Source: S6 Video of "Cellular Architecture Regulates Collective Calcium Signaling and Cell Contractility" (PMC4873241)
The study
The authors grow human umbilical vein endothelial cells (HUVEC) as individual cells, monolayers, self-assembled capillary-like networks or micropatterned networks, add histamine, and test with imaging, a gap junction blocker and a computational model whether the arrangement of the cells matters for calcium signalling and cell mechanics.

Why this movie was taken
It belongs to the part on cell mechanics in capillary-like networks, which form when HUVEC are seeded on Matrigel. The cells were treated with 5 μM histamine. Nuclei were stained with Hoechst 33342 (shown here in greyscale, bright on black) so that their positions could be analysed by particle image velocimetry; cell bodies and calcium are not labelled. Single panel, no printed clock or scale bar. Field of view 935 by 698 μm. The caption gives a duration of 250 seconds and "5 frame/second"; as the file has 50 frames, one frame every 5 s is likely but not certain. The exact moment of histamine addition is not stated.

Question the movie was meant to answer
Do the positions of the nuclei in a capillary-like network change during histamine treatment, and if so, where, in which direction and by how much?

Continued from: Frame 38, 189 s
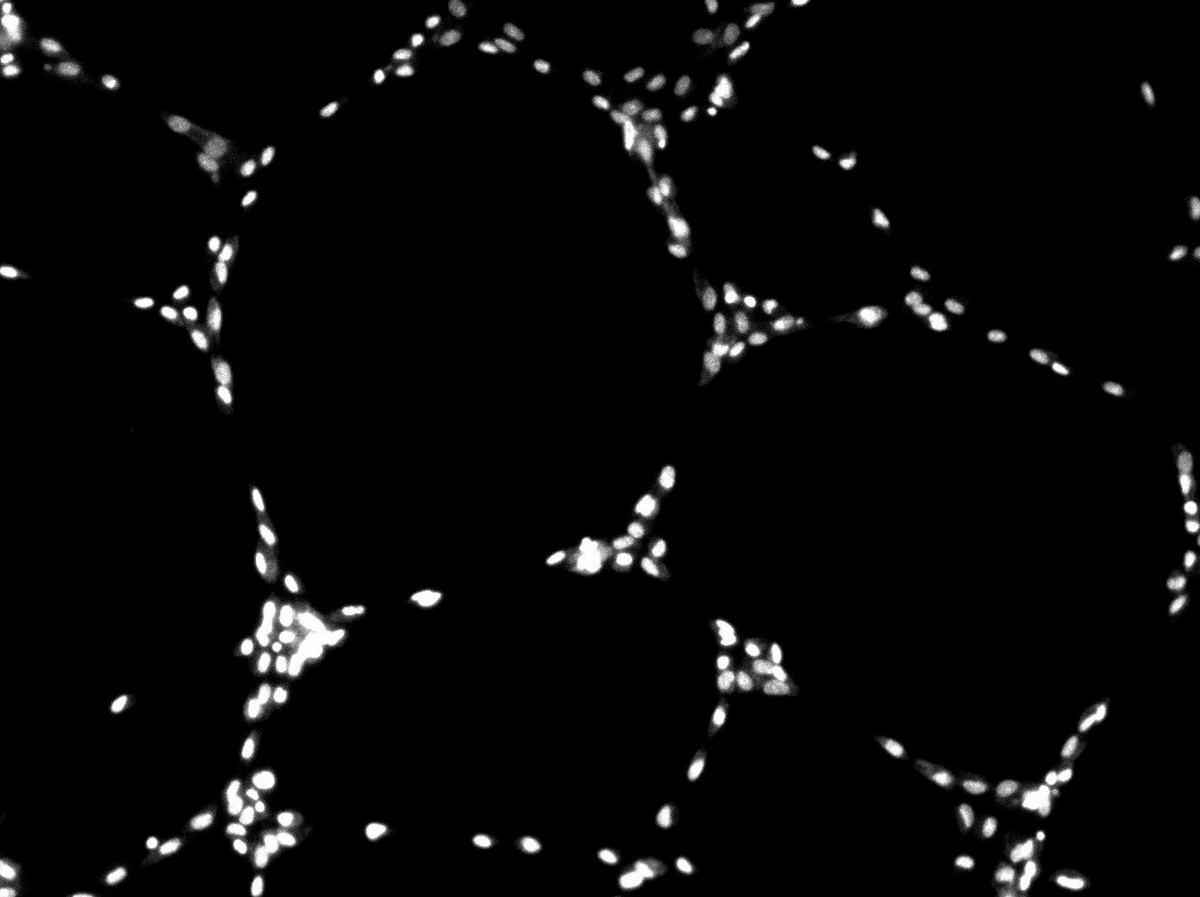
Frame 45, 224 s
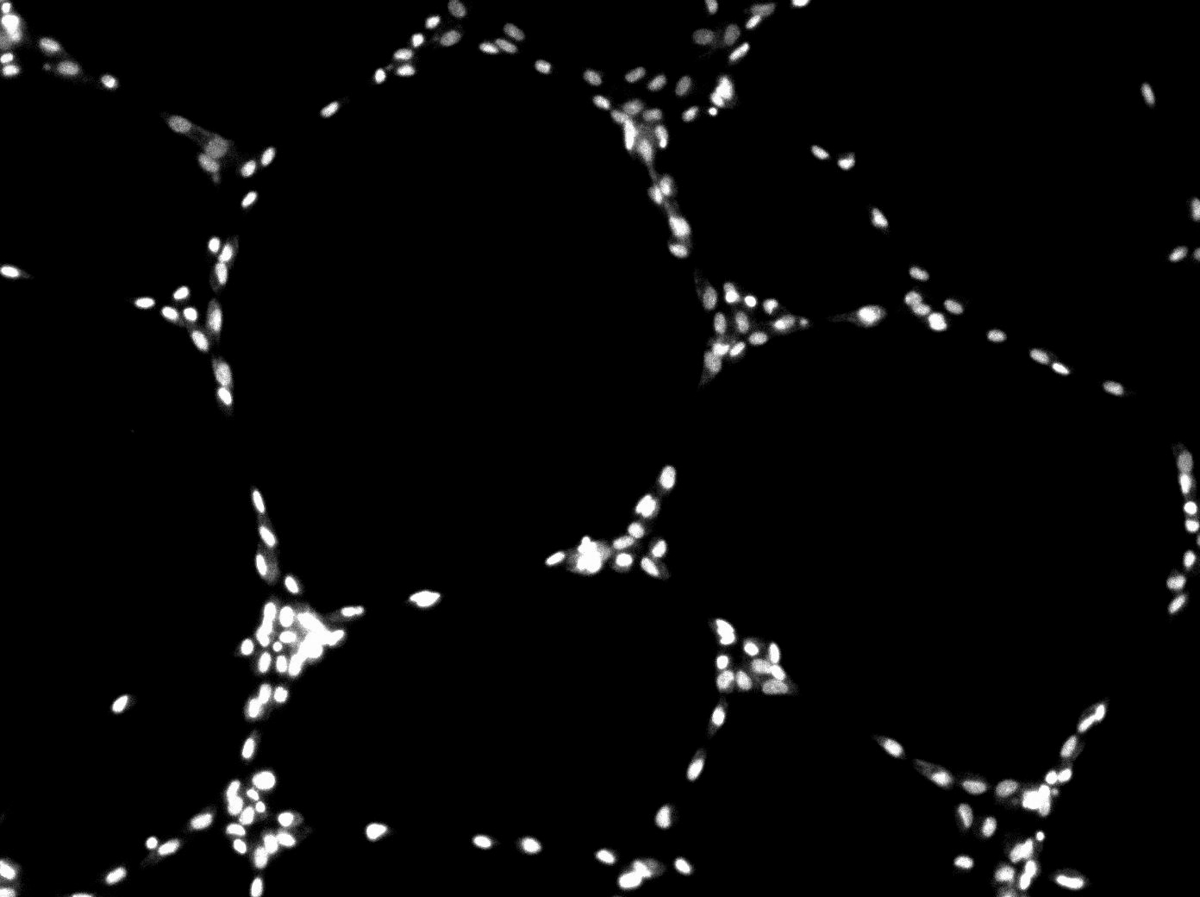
The endothelial network keeps tightening at much the same slow rate, with nuclei moving only about 1 to 2 μm over these 35 s and no recoil or relaxation. Nuclei in the cord above the large lower-left node again step toward it together, and the lone bridging nucleus creeps the same way. The central node's outermost nucleus, facing that bridge, follows by just under 1 μm while the packed nuclei behind it stay put. This suggests that cells along the bridge are pulling on the node's edge more than its core.

In the compact node below the central one, outer-side nuclei edge inward again while the opposite edge moves less, supporting asymmetric tightening. Some nuclei near the top-centre node drift opposite to those in the thin branched cord, which argues against a uniform stage shift.

Sustained actomyosin tension probably underlies this persistence. In the same study a phase-contrast recording of a network given only buffer stays almost still, so spontaneous contraction is a less likely explanation than histamine, although this network has no control of its own.

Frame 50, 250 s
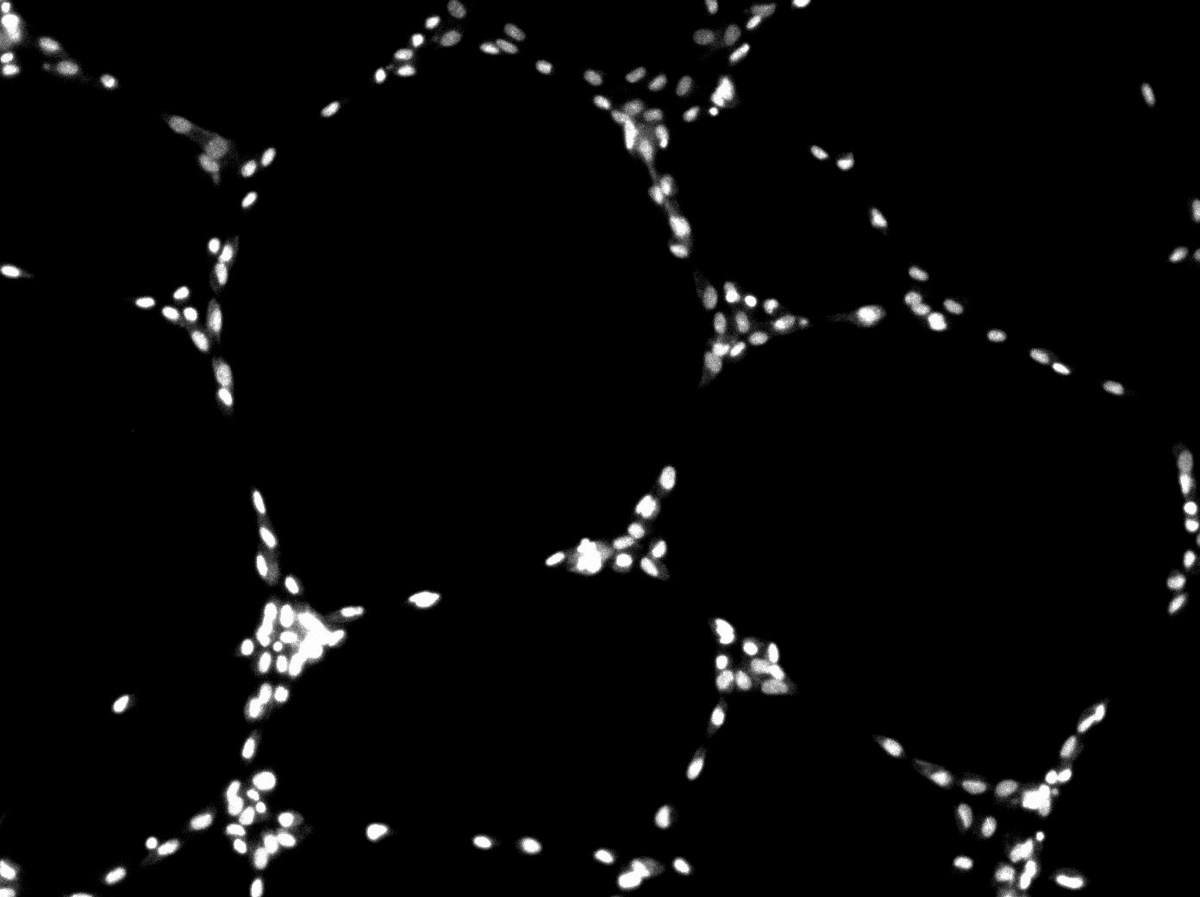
The endothelial network ends the movie still under tension, with about 0.5 to 1 μm of further creep in its slender links and no visible break or recoil. The cord above the lower-left node moves on by 0.3 to 1.1 μm, the lone bridging nucleus shifts by a little over half a micrometre, and nuclei in the outer thin branched cord drift toward the triangular node. In the bottom cord, nuclei at the two ends shift slightly toward each other, so cells there probably shorten the span between nodes as well as pulling toward a node. Most crowded nuclei keep their arrangement. The mobile nuclei now advance at about 1.1 μm per minute, against about 1.8 between 15 and 51 s, so the shortening is slowing without reversing, perhaps as tension nears balance with the matrix and junctions.

Across the movie, nuclei shift gradually, by up to about 10 μm in the sparse cords and often nodeward, after a first few seconds of stillness. Sustained actomyosin tension pulling on compliant links probably explains this. The still start is a short baseline, but without a marker of histamine addition it cannot fix histamine's share.

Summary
The HUVEC network behaves as a set of tension-bearing cellular links joined at multicellular nodes, with Hoechst-stained nuclei as position markers. The nuclei are still for the first 5 s, begin to move between 5 and 15 s, and step fastest between 10 and 20 s. The network then tightens slowly and unevenly to 250 s without visibly breaking or relaxing. The mobile nuclei slow from about 1.8 μm per minute between 15 and 51 s to 1.1 at the end.

By 250 s the average nucleus has moved about 4.5 μm and the most mobile 8 to 12 μm. These lie above the large lower-left node, on the bridge toward the central node, in the outer thin branched cord, on the cord left of the top-centre node and on the outer side of the compact node. Many node cores move much less, although the upper-left, top-centre and bottom nodes shift as groups.

Sustained myosin tension is the probable cause. In other endothelium histamine raises calcium, and RhoA activity and junctional tension are higher by 3 min [PMC6125323]; none of these was imaged here. Movement that starts within seconds probably draws on calcium signalling first.

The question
Largely answered for where, which way and how much. Nuclei do change position, by up to about 12 μm over the movie, or up to roughly 2.8 μm per minute if frames are 5 s apart. Movement is mostly along cords and often toward a node, but whole groups also travel: the upper-left node moves about 6 μm toward the large lower-left one. The top-centre region and the outer thin branched cord move in opposite directions, and an isolated nucleus at the upper right ends where it began, so stage drift alone cannot explain the pattern.

Histamine as the cause is likely but not proved by this movie, which does not mark the addition. Floating bodies and a lost nucleus show that the medium was flowing as movement began, and flow may have contributed to the first step. The study's other movies support histamine. In phase contrast, a network given buffer shifts by a median of about 0.4 μm in 250 s, while what looks like the same network given histamine shifts by about 7 μm, starting abruptly within 10 s. In a separate network, calcium rises almost everywhere between about 10 and 15 s.

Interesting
1. The bridge between the lower-left and central nodes deforms unequally. The lone nucleus moves about 10 μm toward the lower-left node and its neighbour there about 8 μm, while the span to the central node lengthens by about 8 μm. One side probably out-pulls a compliant link. I am fairly sure of the stretch, less of its cause. Laser-cutting either side and measuring recoil would test it.

2. The compact node below the central one tightens asymmetrically: its outer side moves inward up to about 10 μm while the opposite edge shifts about 3 μm. Also, a nucleus alone in the left mesh, away from any visible cord, travels about 7 μm, so the gel itself or an unseen process may be pulled. The movements are clear, the mechanisms guesses. Beads in the gel with myosin and adhesion reporters, with and without blebbistatin, would help.

3. A floating nucleus settles on the central node and a smaller body crosses the triangular node, reaching the tip of its outermost cell by about 173 s. Both travel in roughly the same direction and slow down, which fits carriage by flow followed by weak attachment. Crawling cannot be excluded for the smaller one. Faster imaging with membrane and viability dyes could tell.

